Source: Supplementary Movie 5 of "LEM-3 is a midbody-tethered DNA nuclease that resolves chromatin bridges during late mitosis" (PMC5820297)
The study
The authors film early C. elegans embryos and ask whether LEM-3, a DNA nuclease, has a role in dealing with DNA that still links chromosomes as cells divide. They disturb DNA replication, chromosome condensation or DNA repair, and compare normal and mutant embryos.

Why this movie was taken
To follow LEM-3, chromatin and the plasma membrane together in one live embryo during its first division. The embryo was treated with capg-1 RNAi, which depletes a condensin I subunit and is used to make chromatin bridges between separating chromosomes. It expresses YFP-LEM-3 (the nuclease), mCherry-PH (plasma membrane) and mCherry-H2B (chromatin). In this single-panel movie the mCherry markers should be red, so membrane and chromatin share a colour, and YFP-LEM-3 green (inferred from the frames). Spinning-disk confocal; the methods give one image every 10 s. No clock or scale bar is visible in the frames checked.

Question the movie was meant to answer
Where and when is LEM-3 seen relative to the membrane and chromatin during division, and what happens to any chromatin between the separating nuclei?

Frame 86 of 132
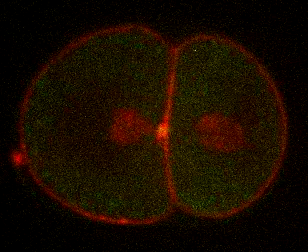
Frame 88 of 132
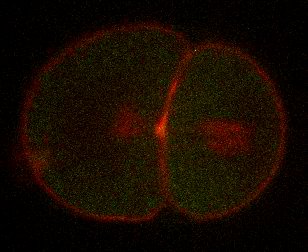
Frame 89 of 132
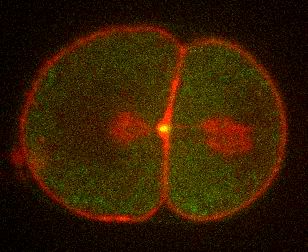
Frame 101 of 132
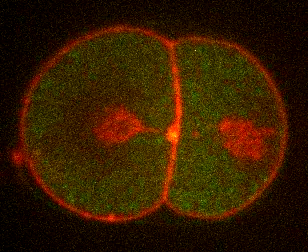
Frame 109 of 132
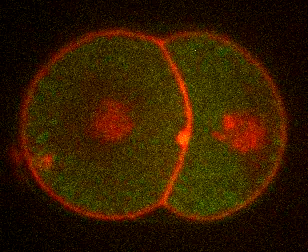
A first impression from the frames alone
The bridge appears to part beside the midbody on both sides, with stepwise loss of LEM-3. Seen: at frames 89-94 LEM-3 is strong where both tethers meet. By 98 it is weaker as P1's line becomes beaded. At 101-102 AB still has a thread to the midbody while P1 has only an isolated bead or short rod, and by 105-109 AB's thread is gone, P1's rod lies at its nucleus and LEM-3 is weaker again. Inference: each arm may be released separately, leaving a stump inside the midbody, rather than by one central cut, and LEM-3 may lose a holding site as each arm goes. Alternatives are mechanical snapping, abscission of each side of the intercellular canal, or normal midbody ageing that releases LEM-3 at the same time.

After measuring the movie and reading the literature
DNA bridge pulls back beside the midbody
In one worm embryo the visible DNA bridge is lost on both sides of the division scar, with the last thread on one side outlasting the other by about 20-50 seconds; the source paper already shows both threads pulling back, and no separate loss of the nuclease for each thread could be shown.

The tests that would decide this could not be run: separate colours for membrane and chromatin, z-stacks, faster imaging and many aligned embryos. What follows rests on one embryo.

When condensin I is depleted, the two nuclei of the first C. elegans division stay joined by chromatin running through the midbody. The first reader saw the bridge part on each side in turn, with LEM-3 falling in steps.

The loss on both sides is seen. P1 chromatin beside the midbody falls close to background between frames 98 and 101, while a bright piece moves outward and joins the P1 nucleus by 103-105. The last AB thread goes at 103-104, some 20-50 s later. But the order is not clean: AB chromatin next to the midbody already falls from 46 to 17 at frame 98, and the outer P1 arm is weak from 94. Frame 104 is blurred.

LEM-3 is already declining before any arm is lost, falls fastest at 96-98, then fades. A model with one break at 98 and ramps fits best; a sigmoid is only slightly worse. Two- or three-step models beat a single step, yet their second break is at 106, not at AB loss. So a step for each arm is not shown, and a link with the early thinning is not excluded.

Other movies weaken the inference. LEM-3 fades without arm loss in 2 of 2 usable movies: bridge-free S1, and S3, where the bridge stays visible. These readings are noisy and partly rebound, and S3 uses a different treatment. In S9 and S10, with mutant LEM-3, bridges also show gaps or isolated beads, and in S10 a thread vanishes at 88 and is back at 92. A missing H2B signal is not proof of a cut. A stump cannot be seen, because midbody red is saturated after the brightness jump at frame 89.

The simplest reading, an inference, is release at or near the midbody with unequal retraction, and LEM-3 leaving on its late schedule. One cut, two cuts, tension and abscission cannot be told apart.

The source paper already reports the event: its text says bridges retract starting from the midbody, and Supplementary Fig 2c shows a matching montage with arrowheads on both sides; Fig 2d plots the LEM-3 decline. Figs 2, 4, 5 and 6 were not opened as images. Later LEM-3 and ANKLE1 papers, read at selected passages, add no per-side sequence. What is left as new is a small lag in one embryo.

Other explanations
Likelihoods overlap and do not sum to 100%.
1. Separate cuts on each side with a stump in the midbody: about 10%. For: unequal final loss. Against: both sides thin from 98; one cut with unequal retraction looks the same; stump untestable (saturated, shared red).
2. Mechanical snapping: about 20%. For: nuclei move apart under a stretched thread; human work shows actomyosin can break bridges. Against: the P1 piece creeps outward over several frames; 10 s sampling could miss recoil.
3. Membrane abscission on each side: about 15%. For: the midbody bulge stays on the interface. Against: no marker of membrane closure.
4. Threads leaving focus: about 20% for single frames. For: 104 is blurred, 98 slightly dim, and S10 shows a thread vanish and return. Against: neither arm is seen again at the midbody in 105-109, and the P1 piece can be followed.
5. LEM-3 losing a holding site with each arm: about 10%. For: multi-step fits beat one pure step, and the fast fall is near 98. Against: decline starts before arm loss, the second break is at 106 rather than 103-104, and LEM-3 falls with an intact bridge in S3.

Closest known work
Nearest: PMC5820297 (source, opened). Same movie and same retraction on both sides of the midbody, with LEM-3 decline plotted. Left as new: only a 20-50 s lag in final loss, 1 embryo.
PMC11975286 (opened, selected passages): times of LEM-3 focus appearance and disappearance for many variants; no per-arm release in those passages.
PMC10131833 (opened, selected passages): human ANKLE1 at the midbody; actomyosin breakage of bridges without it; no two-sided sequence in those passages.
PMC8160109 (review, opened, selected passages): cites bridge constriction at the midbody and bridge DNA and Aurora B becoming mutually exclusive after cleavage in mammalian cells.
PMC5087666 (abstract only): C. elegans midbodies are released then phagocytosed; not about DNA.

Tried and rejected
LEM-3 step for each arm: not resolved; multi-step fits beat a single step but lose to one break plus ramps, and their second break is at 106. Strict P1-first order: narrowed, because AB next to the midbody thins at 98. Defocus as the sole cause of the LEM-3 fall: rejected, membrane red recovers at 99. Stump in the midbody: unmeasurable, saturated red. Comparison across 88-89: not used, gain jump. LEM-3 timing in S9 and S10: weak or absent foci; the same detector finds clear foci in S1 and S3.

